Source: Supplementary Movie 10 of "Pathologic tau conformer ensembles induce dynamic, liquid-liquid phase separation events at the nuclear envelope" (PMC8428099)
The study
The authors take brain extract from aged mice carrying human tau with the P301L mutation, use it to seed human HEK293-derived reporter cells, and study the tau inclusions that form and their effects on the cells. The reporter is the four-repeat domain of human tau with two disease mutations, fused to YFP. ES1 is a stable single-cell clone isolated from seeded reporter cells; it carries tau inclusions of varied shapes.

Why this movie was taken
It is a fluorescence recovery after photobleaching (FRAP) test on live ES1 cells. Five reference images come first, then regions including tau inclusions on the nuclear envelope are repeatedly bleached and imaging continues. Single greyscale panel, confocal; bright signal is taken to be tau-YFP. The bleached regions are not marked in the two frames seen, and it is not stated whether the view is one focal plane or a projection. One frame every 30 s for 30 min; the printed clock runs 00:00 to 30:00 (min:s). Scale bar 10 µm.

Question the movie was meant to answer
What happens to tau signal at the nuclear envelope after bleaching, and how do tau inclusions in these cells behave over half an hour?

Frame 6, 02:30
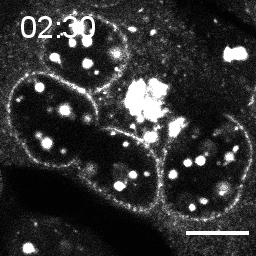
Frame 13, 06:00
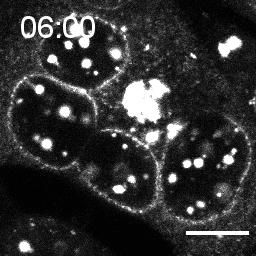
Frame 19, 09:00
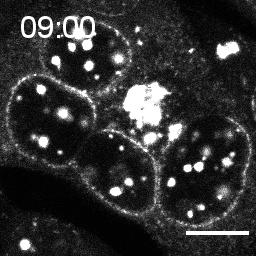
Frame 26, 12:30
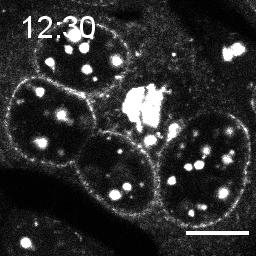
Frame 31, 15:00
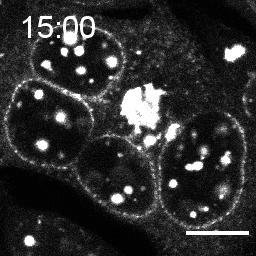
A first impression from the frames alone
The bleach mark on the rim turns with the nuclear inclusions, so rim tau rides on the nucleus. Seen: the nucleus turns by about 20° in the plane, mostly after 12:30. The edge of the rim gap stays within a few degrees of its original place relative to the inclusions. Inference: rim tau is attached to something that rotates with the nuclear interior (envelope, lamina or pores) rather than to a stationary cytoskeletal cage around it, and it does not slide measurably along the envelope. This separates 'slow exchange' from 'slow lateral movement' in one unplanned experiment.

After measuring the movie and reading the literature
Tau on one nuclear rim turns with nucleus
In one nucleus with a bleached gap in its shell of tau, the gap edge, the speckles of the shell and the tau clumps inside turned together by about 18 to 21 degrees while a tau clump touching it from outside stayed put, so the shell seems to move as part of the nucleus.

Cells seeded with pathological tau often carry a speckled shell of tau around the nucleus. The source paper bleached two patches and concluded that the shell refills within 15 minutes, like a liquid. The first reader noticed that one nucleus turns and the bleached gap turns with it.

What could not be tested comes first. There is no marker of pores, lamina or filaments, no 3D series and no disruption experiment, so what holds the tau is inferred. No other movie opened bleaches rim tau.

The observation holds, clearly in 1 of 3 bleached nuclei. In the right-hand nucleus the rim next to the gap ends at 65° until about frame 25, then moves to 83°, a turn of 17.5°. Seven inclusions, tracked separately, turn by 19.3° (leave-one-out 17-20°; 15.5° if only five central ones are used) and keep within about 2° of the edge. Speckles on the unbleached rim are a better mark than one edge: still at first, then turning about 21°, well above a shuffled null. A tau clump touching this nucleus from outside stays at 126-130°.

The other two nuclei are less clear. In the left one the speckles turn by about 12° and the lower gap edge by about 10°, but the upper edge does not move. In the middle one speckles and both gap edges move the opposite way until frame 46, after which the edge measurement fails, and one arc disagrees.

Other results also count against a simple picture. The right nucleus deforms and probably tilts late: inclusions fade in and out and the fit compresses to 0.82. Speckles lose their pattern over long lags. The gap edge is about 0.3 µm wide in most mid-movie fits but 0.6-0.7 µm in three of the last four. The gap does refill in part: little above nearby cytoplasm (86 grey levels before, 6-20 later), but raw gap-to-rim ratio rises from 0.14 to 0.35-0.5. So exchange is partial, not absent, and less than "rapidly regained" (shown by four frames in Fig. 2c) suggests.

A stationary cage around the right nucleus is therefore unlikely; attachment to the envelope, a shell stuck to it, or a cage that turns with it all remain possible.

Rim proteins in rotating nuclei are ordinary: a lamin A study found about 80% immobile and had to correct for nuclear rotation. A recent preprint says the tau ring has its own dynamics. I found no report of rim tau followed during rotation. This is a new case of a known kind, in one nucleus.

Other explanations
(a) Stationary cytoskeletal cage: predicts edge and speckles fixed against outside landmarks; contradicted in the right nucleus; about 4%. A cage that turns with the nucleus is not excluded by any test here; about 8%. One clump is the only outside landmark used.
(b) Tilt or deformation alone imitating rotation: present late. Against it as the sole cause: separate speckle arcs shift the same way and rate and the 7-inclusion affine rotation equals the rigid one (19.3°). About 8% as sole cause; likely as a contributor. Only a 3D series would settle it.
(c) Edge moves by refilling from one side: predicts edge moving without speckles; neighbouring unbleached speckles moved too and the edge stood still for the first 10 min; about 4%.
(d) Stage or whole-field rotation: the touching clump keeps its angle, and by speckles the middle nucleus turns the other way (middle measurement noisy); about 1%. The left nucleus does turn the same way by less.
(e) Tracing or centroid artefact: inclusions tracked independently of the rim give the same angle; about 2%.

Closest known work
Nearest opened: PMC539277, FRAP of GFP-lamin A at the nuclear rim: about 80% immobile, half-time about 140 min, and images had to be corrected for nuclear rotation. Same: slow exchange at a rim, nuclei that rotate during FRAP. Differs: lamin, not tau; rotation is a correction, not a result. Left as new: tau rim signal, gap edge, speckles and inclusions seen turning together past an outside landmark, in one nucleus.
PMC12934672 (opened; 2026 preprint): HEK293T tau biosensor cells form a perinuclear tau ring, said (citing earlier work) to have dynamics different from other aggregates; no rotation test in the passages read.
PMC8428099 (source, opened): emphasises rapid recovery.
PMC13102949 and PMC8998617 (search results only, not opened): tau binding to lamin B receptor, and accumulation with Nup98; possible anchors. A report that pore complexes form immobile networks was searched by title and not found; recalled from memory only.

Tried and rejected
Long-lag speckle correlation (frames 19-24 against 43-46 and 56-61): no clear peak, so short steps were pooled. Single-sector chains are not decisive (null 95% 0.60). The far gap end could not be used (clump). Edge fits at frames 6 and 11 were poor (sigma 7-8°), so frame 21 is the reference. Inclusion J was mis-tracked into its neighbour and retracked; it hops again near frame 60. The left nucleus leaves the frame after about frame 50. Middle-nucleus inclusions fade and merge, and its arc 250-339° gave inconsistent shifts. An earlier wording that the mark follows its nucleus in all three was withdrawn: the left upper edge did not move and the middle edge measurement broke down after frame 46.

